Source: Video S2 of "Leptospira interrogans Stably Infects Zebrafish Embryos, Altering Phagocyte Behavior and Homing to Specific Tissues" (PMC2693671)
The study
The authors inject roughly 10 to 100 Leptospira interrogans serovar Copenhageni (spirochete bacteria) into wild-type AB zebrafish embryos about 30 hours after fertilization, into the caudal vein or the hindbrain ventricle, and watch bacteria and host cells in the transparent living embryo. At this age there is innate but no adaptive immunity.

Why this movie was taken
It is part of the description of the early hours after infection by the intravenous route. It is a single grey panel, DIC (transmitted light) microscopy on a widefield microscope, with no fluorescence shown. Whether these bacteria had been stained with the red dye SYTO 83 is not stated. White arrows in the first frame point to round cells; the related still figure uses arrows for phagocytes. Scale bar 20 µm. The caption says only shortly after infection; the frame interval and exact time are not given, and no clock is printed.

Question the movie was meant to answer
What do phagocytes look like, inside and in outline, and how do they and their contents behave soon after leptospires are put into the bloodstream?

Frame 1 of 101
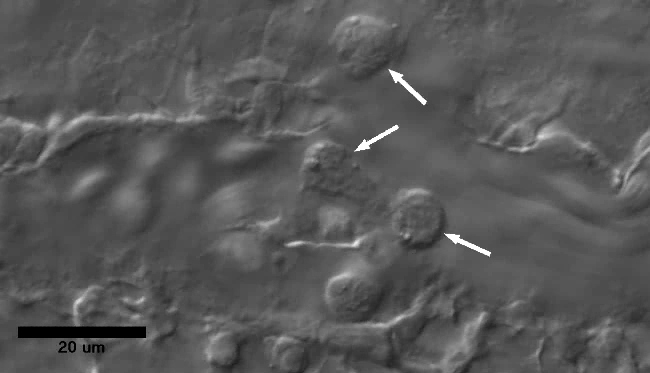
The scene is a living zebrafish embryo's blood vessel, probably a large vein, with thin endothelial walls bounding a plasma-filled lumen roughly 30 µm wide. Soft, out-of-focus ovals and streaks in the lumen are probably red cells carried by the flow. At this age defence rests on innate phagocytes, chiefly primitive macrophages with some early neutrophils, which in other zebrafish infections capture bacteria directly from the blood. They bind a microbe, wrap actin-driven membrane around it and enclose it in a phagosome that fuses with lysosomes. Injected leptospires challenge that system with thin, motile spirochetes, and the movie asks how the phagocytes' surfaces and contents behave soon afterward.

Three arrowed cells, probably phagocytes, are about 8–10 µm across and sharply granular, consistent with cytoplasm full of vesicles and organelles. Two are nearly round, suggesting little spreading, whereas the central one broadens from a rounded top into a less defined skirt, perhaps a lamella attached to the wall or to neighbouring cells. A similar unmarked round cell lies near the lower wall. No leptospire can be identified: they are only about 0.1 µm thick, and DIC alone cannot show whether a granule holds one. The bright line below the central cell is more likely a membrane edge or fold. Whether these cells are crawling, tethered or drifting needs later frames.

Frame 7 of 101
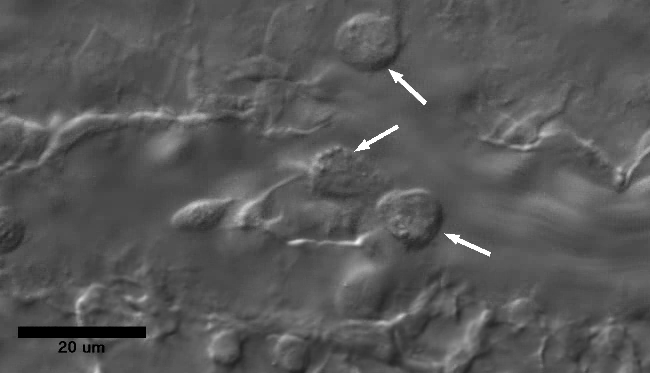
The phagocytes hold their places against the bloodstream, so they are attached rather than drifting. Red cells are replaced or smeared in every frame, while the three arrowed cells shift by only a micrometre or two. Adhesion to endothelium or to one another probably resists the drag.

The attached cells are also reshaping. The central cell draws its rounded top down into a compact, ragged-edged granular body, and the right-hand cell broadens toward it, now nearly touching; cortical actin remodelling is the likely driver. Their granules rearrange, but no leptospire or phagosome can be distinguished.

About midway, a spindle-shaped cell roughly 9 µm long appears beside the central cell and stays, its tapered end joined to membrane folds. A thin strand now links these folds to the central phagocyte. This could be a blood cell snagged on a phagocyte process and stretched by flow, or another phagocyte crawling in. The unmarked cell near the lower wall loses its sharp granularity, probably by moving in depth.

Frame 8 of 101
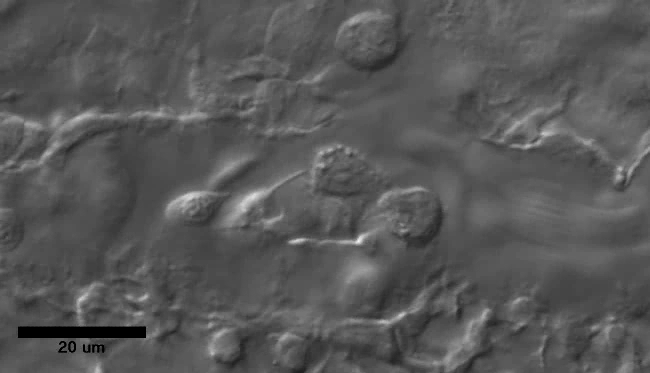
The phagocytes remain anchored while red cells keep streaming past, and the main change is beside the central one. The spindle-shaped cell plumps slightly and shifts about 1 µm away from the central phagocyte, keeping its length of about 10 µm and its taper pointing toward the membrane folds. It shows a rounded, textured interior, which could be a nucleus or a cluster of vesicles. Embryonic zebrafish red cells are nucleated, so this does not settle whether it is a tethered red cell or a leukocyte. Changing drag on a deformable, tethered cell would explain the shape change.

The folds themselves thicken at the base of the strand and gain a grainy texture, as if a cell body is filling in there, though a focus change could add to this. The strand to the central phagocyte persists, favouring a real cell process or membrane tether. The central cell's upper margin now looks beaded, from vesicles beneath the membrane or small surface ruffles. A blurred rod about 8 by 2–3 µm appears next to the spindle cell; it is far too thick for a single leptospire and is probably a red cell seen edge-on. No uptake is visible.

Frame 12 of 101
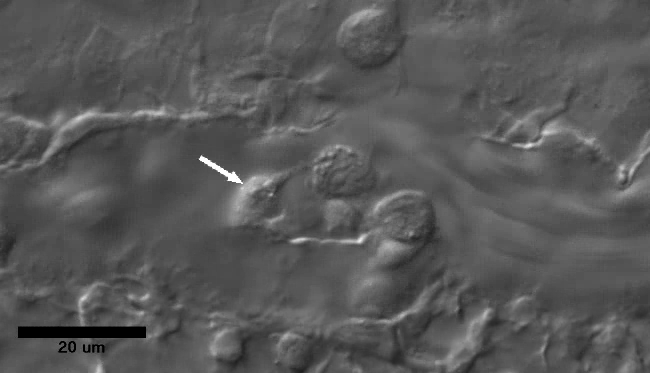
A further phagocyte is rounding up beside the central one. Most of what looked like membrane folds is the body of a granular cell, newly arrowed, swelling into a dome about 8–9 µm across; only a short bright fold beneath it stays exactly where it lay in frame 1, so that piece probably belongs to the vessel. The cell's strand to the central phagocyte becomes shorter and fainter as the body bulges along it, consistent with actomyosin pulling in a process, though partial loss of focus could contribute.

The spindle-shaped cell lets go early in the interval: it thins, then a lens-shaped cell, probably the same one, lies several micrometres away and is soon gone. Such brief holding, with the taper pointing at the attachment and release away from it, favours a red cell snagged and stretched by flow over a crawling leukocyte; its single round core fits a nucleated red cell.

The central phagocyte returns to a rounder outline, with coarse, winding contents that have rearranged. These could be vesicles or a folded nucleus; no leptospire can be identified. The third originally arrowed cell, above the lumen, now trails a hair-thin process. A smooth, blurred cell presses beneath the right-hand phagocyte, perhaps another blood cell lodging there.

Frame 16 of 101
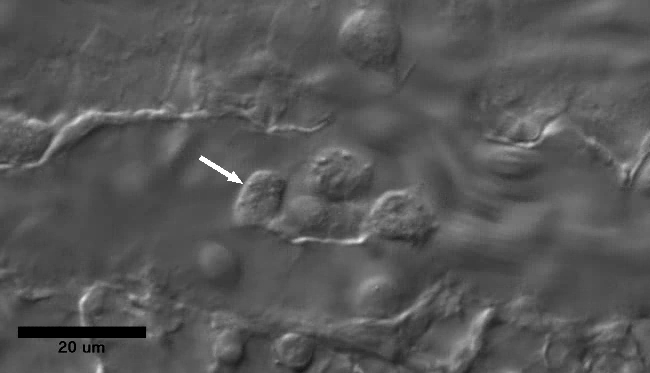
The newly arrowed phagocyte finishes pulling in its process. Its strand to the central cell is gone by about midway, and it is now a compact, granular oval with a clear margin, seated on the short bright fold at the end of the bright membrane line. This supports retraction over loss of focus, because its body sharpens as the strand goes, probably through cortical actomyosin contraction.

The right-hand phagocyte does the opposite: its smooth, rounded outline turns ragged, small points appear on its downstream or upstream margin (flow direction is unclear), and it ends slightly broader at much the same height. The third of the originally arrowed cells, above the lumen, also puts out a short, forked process from its underside. Ruffling or short protrusions are likely in both, with granules spread through the cells, but none can be identified as a phagosome.

The blurred cell beneath the right-hand phagocyte is gone by midway, so that contact was brief and not engulfment. Red cells still stream past, one briefly sharp, as expected if pulsatile flow slows between heartbeats. A smooth, rounded body lies beneath the central phagocyte, perhaps a trapped blood cell or part of a phagocyte out of focus.

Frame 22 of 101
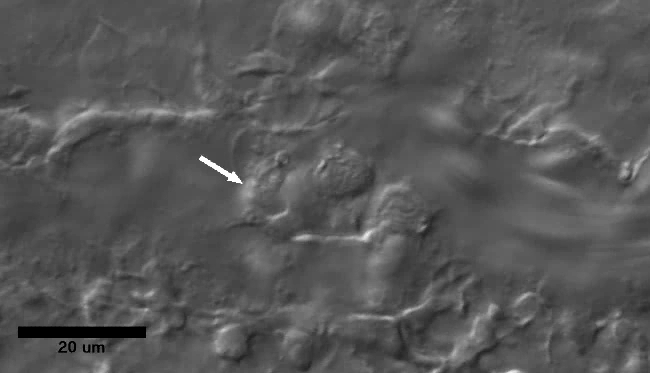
The arrowed phagocyte starts to reach toward the upper vessel wall. From about frame 17 a thin arc, probably the rim of a granule-poor sheet, stands about 4–5 µm beyond its granular body on the side facing that wall, which is how an actin-driven lamella would look. Its interior looks less granular and its outline blurs from frame 18, as the plane shifts, so focus may help reveal the sheet. A round body about 2 µm wide appears near its upper edge from frame 21, possibly a vacuole.

The bright, pointed fold and dark line beneath this cell were there in frame 1, before the cell rounded up, and have not moved relative to the bright partition. They therefore look like part of the vessel on which it sits rather than a foot of its own.

The right-hand phagocyte shows nested curved lines, probably folded membrane or ruffles, and keeps its ragged projection on the side away from the cluster. The central cell stays compact and granular. The smooth body beneath it fades, as expected of something at another depth, so its loss is not evidence of uptake. The partition persists through the refocus, suggesting an upright membrane sheet, possibly endothelial. No leptospire or phagosome can be identified.

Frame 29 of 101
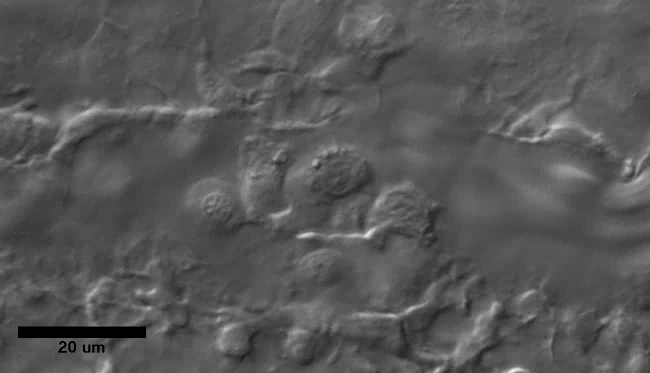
The phagocytes remain anchored, and the arrowed one fills the sheet it had sent toward the upper vessel wall. Granules move up behind the thin leading arc, first as small spots near frame 24, and its body becomes a column about 12–13 µm tall and 7 µm wide, mostly by frames 25–26. A thin sheet first and cytoplasm after fits actin-driven extension, probably along endothelium, although a slight focus change may exaggerate it. The bright fold at its base, a fixed part of the vessel, shows that the cell has lengthened rather than been carried upward. A round body about 2 µm wide persists near its upper edge, consistent with a vacuole or phagosome, but nothing identifies its contents.

The central phagocyte takes on a crisp oval outline, with bead-like bodies now clear around its rim. These are probably vesicles or small surface ruffles. The right-hand cell keeps its ragged edge.

A smooth oval cell arrives beside the arrowed phagocyte in frame 28. One frame later, a round cell there shows a textured body about 5 µm across within smooth cytoplasm. This probably represents a nucleated red cell pausing or passing in slow flow; another blurred cell appears beneath the cluster. Proximity alone does not show adhesion or uptake.

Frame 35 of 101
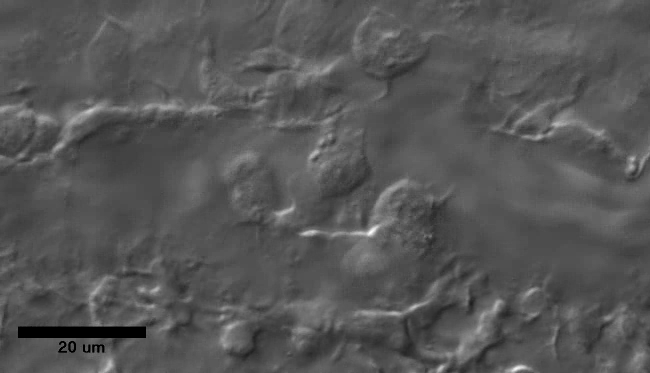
The phagocytes keep their anchorage while redistributing their bodies, and two of them move in opposite directions. The central cell, a crisp oval before, pushes a broad extension toward the upper vessel wall from about frame 31, becoming a taller wedge whose larger vesicles or surface beads gather along one shoulder. The arrowed cell draws its column down from that wall and leans away from the fixed bright fold at its base. Actin-driven protrusion and actomyosin contraction probably drive these shapes. The arrowed cell softens abruptly at frame 33, so a depth change contributes, and losing sight of its round body says nothing about digestion.

The right-hand phagocyte domes up and holds out a thin spike about 3 µm long, probably a filopodium or retraction fibre. The third of the originally arrowed cells, above the lumen, shifts about 2–3 µm relative to the vessel, trails a thin strand toward the lumen and spreads an arched sheet on its far side, so it is crawling or probing too.

The round cell with the textured body is gone by frame 31, supporting a passing red cell. No uptake is visible.

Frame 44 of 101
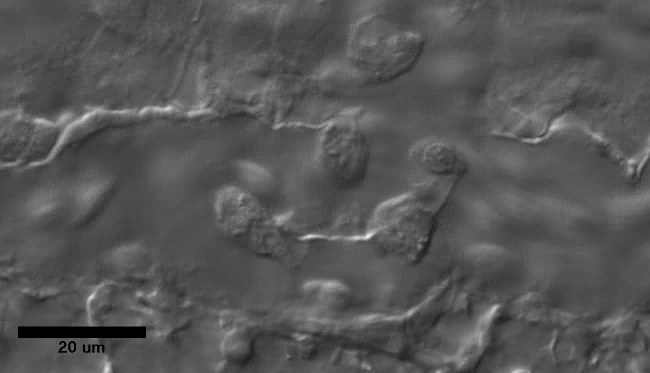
The phagocytes now spread along membranes, and two extend in different ways. The arrowed cell advances past the partition's near end: a faint, granule-poor triangular sheet appears beyond the fixed fold by about frames 37–39, and by frame 44 granular cytoplasm fills much of it, stretching the cell to about 17 µm and carrying its front into the channel on the lower-wall side. A lamella first and contents after fits actin-driven protrusion followed by flow of the cell body.

The right-hand phagocyte flattens its dome and lengthens its spike into a straight-edged process reaching 6–7 µm from the body. A round cell about 7 µm across with clumped contents, probably a nucleated red cell, stays wedged between the central and right-hand phagocytes through frames 39–42 and is gone by 43. In frame 44 another, or the same one displaced, sits at the tip of the process. Contact of a few frames followed by release is not capture.

The central cell narrows against the upper wall, with winding contents, although drifting focus contributes. The cell above it loses its strand by frame 38, flares into a sharply pointed sheet through frame 43, then draws the point in. Blood blurs now reach through the wall gap beside it, so it may lie in a connecting vessel rather than tissue. No leptospire or uptake is identifiable.

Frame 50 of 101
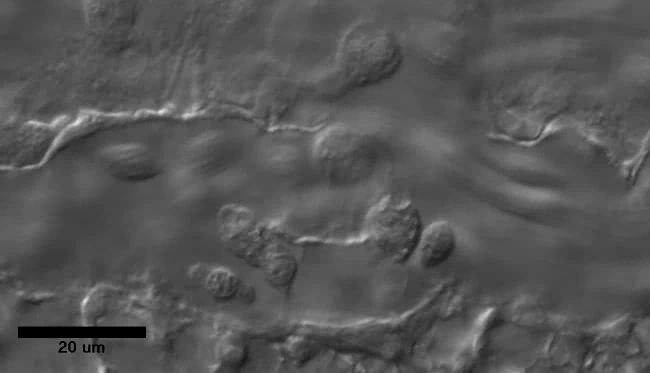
The phagocytes trade one kind of contact for another: the right-hand cell withdraws its process while the arrowed cell holds a strand to the lower vessel wall. The right-hand process shortens over frames 45–48, and the body ends as a compact dome with coarse vesicles, consistent with actomyosin retraction. The blood cells at its tip are gone by frame 47, so that contact was not capture. The oval cell now beside it appears only in frame 50.

From frame 45, a strand about 6 µm long joins the arrowed cell's advancing end to the lower wall. It runs on from the pointed tip of the earlier sheet, along a path where faint, fixed beads already lay before the cell arrived, so it could be a cell process following an endothelial or matrix strand, or that strand itself brought into focus. The cell then narrows in the middle, with a rounded, vacuole-like body at its upper end and a textured lobe, perhaps its nucleus, above the strand. This suggests contents moving toward the lower wall, though focus shifts in frames 49–50.

The cell above the lumen rounds up with a tail, as a crawling phagocyte might. No leptospire is identifiable.

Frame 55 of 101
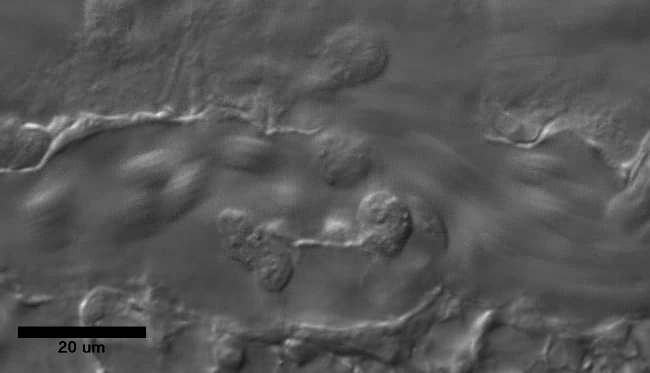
The arrowed phagocyte gathers its contents into the lobe facing the lower vessel wall. From frame 52 that lobe is a fuller granular oval about 6 µm long, and the vacuole-like upper body is smaller and less distinct by frame 55. Actomyosin contraction at the rear probably drives this. The strand to the wall fades to a trace as the lobe fills, so it may be a process being withdrawn or simply going out of focus, and it is not evidence of a firm tether.

The right-hand phagocyte rounds further, and its interior resolves into a circular body about 3–4 µm across among coarse granules. This could be a vacuole, phagosome or nucleus; nothing marks it as holding leptospires. The oval cell beside it slides toward the lower wall in frame 51 and is gone by frame 52, so it was passing blood, not captured prey. A different, smooth cell lies there in frame 55.

The cell above the lumen shifts about 2 µm and loses definition, partly through focus.

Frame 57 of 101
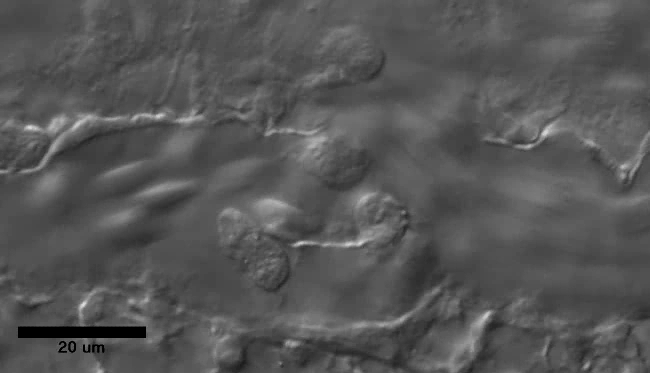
The arrowed phagocyte keeps pooling its cytoplasm into the lobe nearest the lower vessel wall. The narrow waist fills, and by frame 57 the lobe is a granular oval about 10 µm long, with only a small, smoother cap left at the opposite end. The lobe now lies mostly past the partition's near end, on the lower-wall side, while the cap is still on the other side, so the cell is pouring itself around that end. Rear contraction still fits, with the cap as the part being drawn in. The strand to the wall is now barely a stub.

The central phagocyte broadens toward the free end of the upper wall, mostly in the last frame, and its near edge overlaps that membrane, perhaps a spreading contact. The cell above the lumen again shows a thick tail, supporting a real process over a focus artefact. The right-hand phagocyte thins along its base, and its circular body becomes less distinct; a small depth change may contribute, so this is not evidence of digestion.

The smooth cell beside it leaves by frame 56, another passing blood cell. An oval blood cell lies against the arrowed phagocyte in frame 57, but no uptake is visible.

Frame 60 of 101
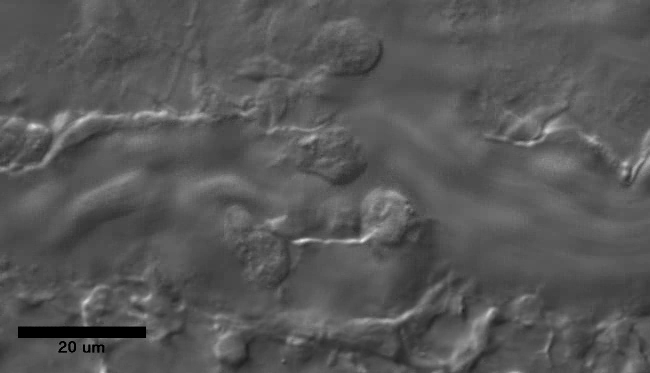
The phagocytes hold on while blood sweeps past them and change little over these frames. The tail of the cell above the lumen now clearly runs into thin membrane folds by the vessel wall. Those folds lay there in frame 1 and sharpen together with neighbouring tissue, so they are vessel or surrounding tissue to which the tail may attach, not a branched base built by the cell. Curved blood streaks bend from the wall gap into the main lumen, strengthening the idea of a connecting vessel.

The right-hand phagocyte keeps its dome at about the same height and shows a small pointed projection on its outer side by frame 60, perhaps a filopodium or retraction fibre. Its contents look more winding and its circular body is less distinct, but the depth change prevents reading this as digestion. The central cell becomes more angular, with coarse, winding contents.

The arrowed cell's cap persists, so its contraction has slowed or paused. The blood cell against it leaves by frame 58. A blurred, rounded body over the partition beside the right-hand phagocyte is seen in frames 58–59 and gives way by frame 60 to the faint fixed texture of that place, so it was probably passing blood at another depth. No uptake is visible.

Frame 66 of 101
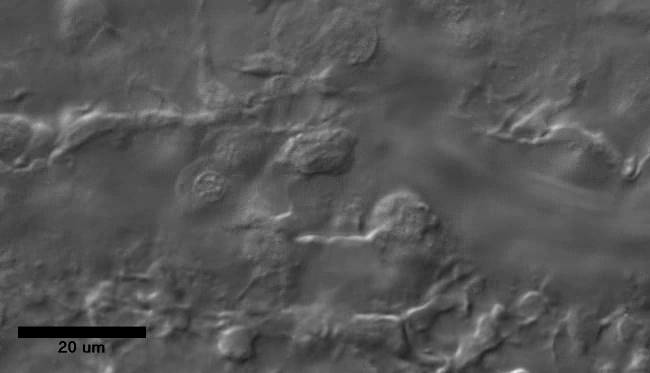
Two blood cells stall beside the phagocyte cluster, and their interiors settle what the textured bodies are. Arriving around frames 62–63, each has a round, coarsely clumped core about 5 µm across within smooth cytoplasm, as expected of nucleated embryonic red cells. They stay nearly in place through frame 66 while streaks continue on the far side of the cluster. The near lumen looks quieter, so slack flow in the cluster's lee, or weak adhesion, could hold them; neither is being engulfed.

The phagocytes keep changing shape, though the plane drifts. The central cell flattens into an oval about 11 µm long along the upper wall, its contents strongly folded. The right-hand cell broadens, with a smooth crown over coarse granules and a ragged outer edge. The cell above the lumen appears to spread from about 10 to 16 µm, although overlap with another cell is possible.

The arrowed cell loses its sharp lobe and cap from frame 62, while thin strands appear toward the lower wall. This fits refocusing onto attachments better than completed contraction. No leptospire is identifiable.

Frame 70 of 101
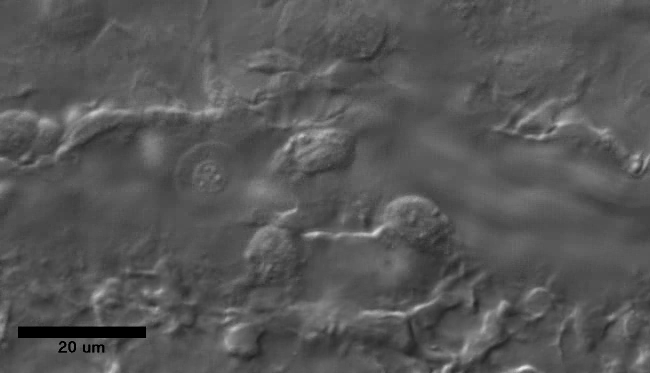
The phagocytes stay attached, and two of them now show compact, rounded, granule-filled bodies. The arrowed cell re-forms as a granular dome about 8 µm wide beside the near end of the bright partition, building up over frames 67–69 while its thin strands toward the lower wall fade. Actomyosin rounding could do this, but other cells change level too, so refocusing onto its upper body contributes. The right-hand phagocyte shows a smoother crown packed with fine granules and a few small round bodies, probably vesicles; none can be called a leptospire-bearing phagosome.

The central cell keeps its oval body and bright beaded shoulder, but its contents now lie in parallel ridges and a thin skirt slopes away beneath the shoulder, perhaps a lamella gripping the wall.

One stalled red cell leaves by about frame 68. The other holds its place while blurred cells pass nearby, so weak adhesion to endothelium now looks more likely than slack flow alone.

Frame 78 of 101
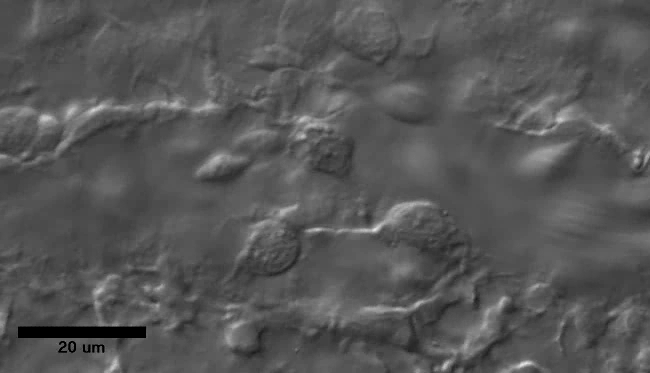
The phagocytes keep their footholds while two remodel in opposite senses. The central cell gives up its oval lying along the upper wall and becomes compact and angular, mostly over frames 75–78, its parallel ridges replaced by coarse, ring-like contents; contraction with vesicle movement is likely, or a deeply folded nucleus may have turned. The right-hand cell settles into a lower, broader dome with a smoother crown. The arrowed cell sharpens into a rounded body packed with winding granules, with a thin process toward the lower wall. Beside the cell above the lumen a thin, curved edge appears from frame 75, possibly the rim of a ruffle or sheet. Focus wavers at frame 74, so part of all this reflects depth, and no leptospire is identifiable.

The stalled red cell holds until frame 73 and is missing from its place by frame 75, so any adhesion was reversible. From frame 75 a spindle-shaped cell about 8 µm long sits beside the central phagocyte, some 7 µm from that place, with a blurred one between them by frame 77. Flattened red cells seen edge-on would look like this, and the first spindle could even be the stalled cell moved and turned, so the earlier spindle need not have been stretched by flow.

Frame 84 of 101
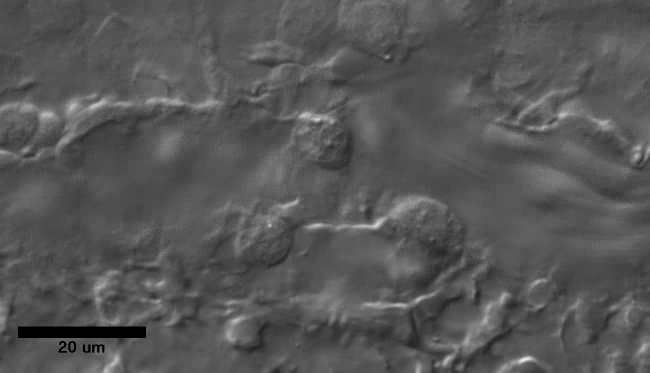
The arrowed phagocyte switches the side on which it holds processes, while its body stays by the bright partition. A thin, hooked extension reaches along its side away from the cluster by frame 81 and becomes a broader, ragged fold by frame 84, as the process toward the lower wall fades. Actin-driven probing with withdrawal elsewhere is likely, since the vessel walls stay comparatively steady. A refractile point under 1 µm wide persists inside this cell from about frame 79, perhaps a dense granule or lipid droplet; it cannot be identified as a leptospire.

The right-hand phagocyte swells into a fuller dome, with fine granules spreading into its previously smooth crown. The central cell loses its angles and rounds up, its contents less coarse, though slight softening in the last frames contributes.

Beside the central cell, an oval with a round core appears in frame 80 and a thin spindle in frames 81–83, then is gone, fitting nucleated red cells turning or replacing one another. No uptake is visible.

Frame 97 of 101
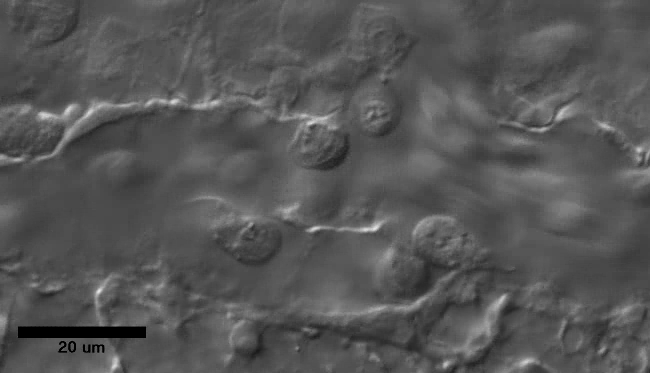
The right-hand phagocyte gives up its contact with the bright partition. It draws in its broad side there, rounds to about 9 µm and ends about 4 µm from the partition's far end, with a thin process extending along the lower wall from about frame 93. Protrusion on one side with release and contraction on the other suggests actin-driven crawling. The arrowed cell mainly reshapes: it elongates away from the partition by frame 91, then contracts to a tapered oval and holds a curved process about 5 µm long into the lumen, while its main body shifts only 1–1.5 µm. A ring-like body about 2 µm wide is clear beneath its refractile point from about frame 91, perhaps a vacuole; its contents are unknown. A focus change contributes late in the interval.

The partition keeps its place relative to the vessel walls with its far end bare, so it is an independent structure, probably endothelial, and cannot be the right-hand cell's sole anchor.

The central phagocyte rounds up at its wall contact, with small vacuole-like bodies near its top. From frame 95 a nucleated red cell about 8 µm across stays in the wall gap, between the central cell and the ragged lower edge of the cell above the lumen. The smooth body under the right-hand cell persists outside it, perhaps a lodged blood cell. No leptospire or uptake is identifiable.

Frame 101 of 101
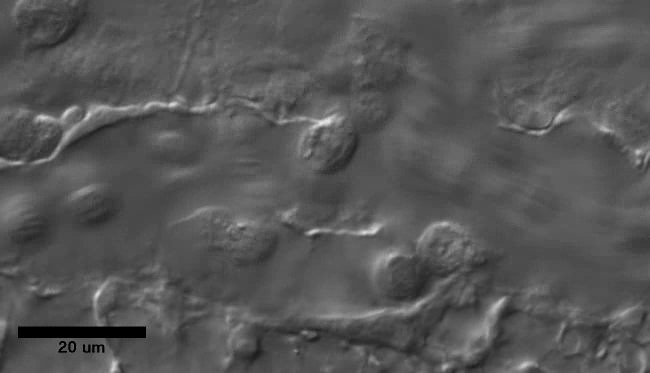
The arrowed phagocyte spreads again. A thin, finely granular sheet fills in beneath its curved process from about frame 99, and by frame 101 the cell is a flattened body roughly 16 µm long, its granules dispersed. The curved process seen at frame 97 was therefore probably the edge of a lamella, though a focus change may help reveal the sheet. Actin-driven spreading would let a phagocyte survey more of the wall and plasma.

The red cell in the wall gap does not leave. A spindle-shaped cell, probably another red cell, lies beside it in frame 100 only, and the round cell is still there, fainter, in frame 101. Over frames 99–101 a faint column joins it to the phagocyte above the lumen, whose outline runs on toward the red cell's margin. This could be a phagocyte process in contact with it or overlap at another depth; it does not show engulfment.

The central cell rounds up at its wall contact, with larger vacuole-like bodies around its rim. The right-hand cell stays domed as its thin outer process fades, by retraction or defocus. The smooth body beside it sharpens into a separate round cell, so it remains outside, probably a lodged blood cell.

Overall, these phagocytes remain in place while changing shape and contents, but the movie shows no identifiable leptospire or completed uptake.

